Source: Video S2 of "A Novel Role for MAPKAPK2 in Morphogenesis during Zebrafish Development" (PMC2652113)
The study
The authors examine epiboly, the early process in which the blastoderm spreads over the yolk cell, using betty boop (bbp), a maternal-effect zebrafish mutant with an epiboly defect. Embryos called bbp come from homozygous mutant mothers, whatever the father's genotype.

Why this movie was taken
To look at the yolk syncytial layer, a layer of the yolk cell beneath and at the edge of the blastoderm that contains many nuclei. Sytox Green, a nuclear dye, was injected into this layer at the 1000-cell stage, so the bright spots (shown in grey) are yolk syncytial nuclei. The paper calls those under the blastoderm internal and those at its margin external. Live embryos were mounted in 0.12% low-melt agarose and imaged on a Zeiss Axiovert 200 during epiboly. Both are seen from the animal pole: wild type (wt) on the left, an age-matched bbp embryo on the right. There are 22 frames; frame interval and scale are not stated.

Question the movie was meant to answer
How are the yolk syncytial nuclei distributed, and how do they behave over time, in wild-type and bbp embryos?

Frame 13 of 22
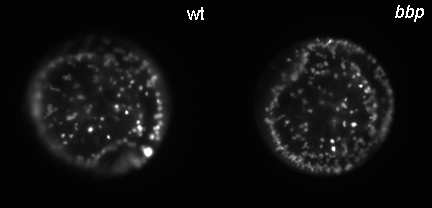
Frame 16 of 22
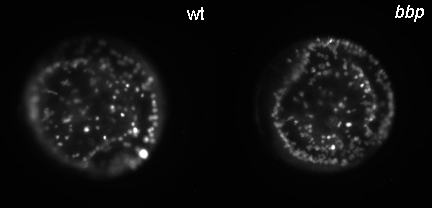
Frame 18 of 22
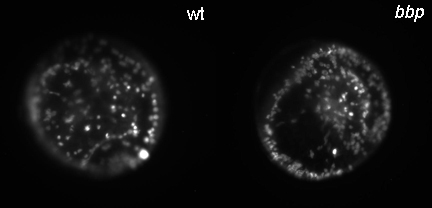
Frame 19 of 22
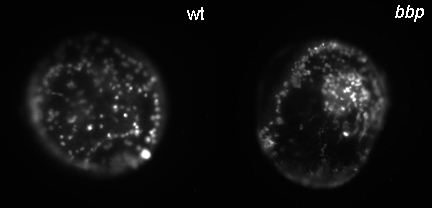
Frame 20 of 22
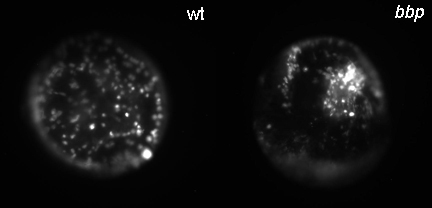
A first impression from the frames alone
One-sided inward jerk and outward rebound of the YSL margin just before collapse. Seen: the marginal band moves inward on two adjoining sides from frame 15 to 16, exposing a faint rim, while the opposite rim stays put. By frame 17 it has swung back out, and nearby internal nuclei lie in a stretched row parallel to the margin. By frame 18 that side of the animal face is empty. Established: bbp embryos show early, abrupt marginal constriction after movements of the embryo. Inference: this looks like a local load-and-slip event (a contractile pulse followed by loss of anchorage) rather than a uniformly tightening purse string. The side that jerks is also the side that empties, so the pulse could mark where failure starts.

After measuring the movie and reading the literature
One-sided margin pulse before bbp yolk nuclei collapse
In this mutant fish embryo, one side of the margin pulls inward and swings back out just before the nuclei beneath it rush to the far side, which is largely the 'strong shimmying movement' that the source paper already says comes before the collapse and marks the side the nuclei leave.

The cause of this movement cannot be tested here: no myosin, actin, tension or attachment is imaged, and the calcium movie viewed shows no collapse. What follows is about motion.

In wild-type zebrafish the margin closes over the yolk slowly. In bbp embryos it constricts abruptly at half coverage and the yolk bursts. The first reader saw one side of the marginal nuclear band pull in and swing back just before the internal nuclei collapsed.

The movement is real, once, in this embryo. From frame 12 to 15 the band is almost still. At 15->16 the lower and left sectors move inward 4-6.6 px while the opposite rim stays within about 2 px; at 16->17 four of these five sectors move outward 2-9 px, and the far left does not return. Displacement maps agree. A rigid roll explains only 11-12% of the motion, and the wild-type half is smooth. At frame 18 the lower-left face is empty.

The outward phase is not a simple return to rest. The lower outline passes its starting radius, 70.5 px, to 74.5 and then 82 px, while the top and upper right move inward. This looks like yolk pushed into a relaxed side; a snapped anchor remains possible.

The order appears in 3 of 3 bbp embryos that can be scored. In side view (S3) the left outline moves in 5 px, returns, then bulges 10 px beyond its start, at four thresholds, and nuclei leave that side as it returns. In bright field (S1) the left flank dents at frames 47-48, relaxes, and fails left-first at 52; wild type shows no dent then. Against a trigger: of two clear S1 dents after frame 14, only the last preceded collapse, and a weak one lay on the other side. Before frame 14 the measure also fires in wild type, so earlier shimmies cannot be scored. S6 is too coarse to score.

The source paper already has the main point: after a strong shimmying movement the internal nuclei 'withdrew from the location' of that movement, citing this movie and S3, and shimmies are attributed to abnormal actin contraction. Figs 2-4 show the notch, the withdrawal and the calcium, but not the inward-outward order. Premature ring contraction is also known after nrz knockdown.

Conclusion: observation confirmed; local, one-sided character supported in three embryos; load-and-slip untested; the side relation already in the paper. A modest kinematic detail remains.

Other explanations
1) Elastic load-and-slip or local loss of anchorage (first reader): fits the rebound and the row of nuclei left at frame 17. Against: outward motion overshoots as a bulge at 18-19 (S outline 70.5 to 82 px); no tether imaged. About 15% as main cause. 2) Yolk pressure drives the outward swing because the right side contracts: -2 to -3.5 px on the right at 16->17, -7 to -8 px at N/NE at 17->18. Does not explain the inward pull; probably the second half of the best explanation. Not separable from rival 1 here. 3) Roll or tilt: against, 11-12% explained and speed greatest at the rim at 15->16; side view shows local indentation. About 5%; some bulk shift is mixed in from 17->18. 4) Stage, splice or registration artefact: against, WT half smooth, two other movies repeat it. About 2%. 5) Uniform purse string only: against, one-sided in 3 of 3 bbp embryos; but a circumferential constriction still follows in S1 (both flanks notched at f52), so the two coexist.

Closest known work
PMC2652113 (opened): the nearest; same movie, same shimmy-then-withdrawal and side relation. Left over as new: the in, out, bulge order of the margin, and its measurement in S1 and S3. PMC4632309 (opened): review of nrz knockdown: YSL calcium release and premature actin-myosin ring contraction squeezing the embryo; same class of failure, no one-sided pulse in passages read. PMC8585776 (opened by keywords): rab5ab yolk morphants burst shortly after 50% epiboly with constriction ahead of the EVL margin and asymmetric yolk flows, but reduced tension; no pre-collapse pulse in passages read. PMC12912265 (opened by keywords): Camsap2a, actomyosin flow and ring tension; no collapse in passages read. PMC8248263 (abstract opening only): Syne2b; not the same event.

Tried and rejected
Roll or tilt, stage jump or splice: rejected. Whole-image phase correlation was too coarse (-0.8, +0.8 px), so local block matching was used, with 12-15 as the quiet case. Two S1 outline scripts failed, rewritten. Extending it to all S1 frames went partly against it: in frames 1-13 WT also scores up to 456 px and bbp up to 375 left and 284 right, because the early blastodisc-yolk junction is itself a notch, so the measure counts only from about frame 14 and the earlier shimmies could not be assigned a side. S3 band height by bin was noisy; outline and centroid used and checked at four thresholds. S6: nine failing embryos viewed, failure often one-sided by eye, no pulse scored, no side count claimed. S5 viewed at 16 frames: no collapse, calcium at the pulse untested. No blinding. Match scores at 17->18 and later are sometimes low; used for direction only.

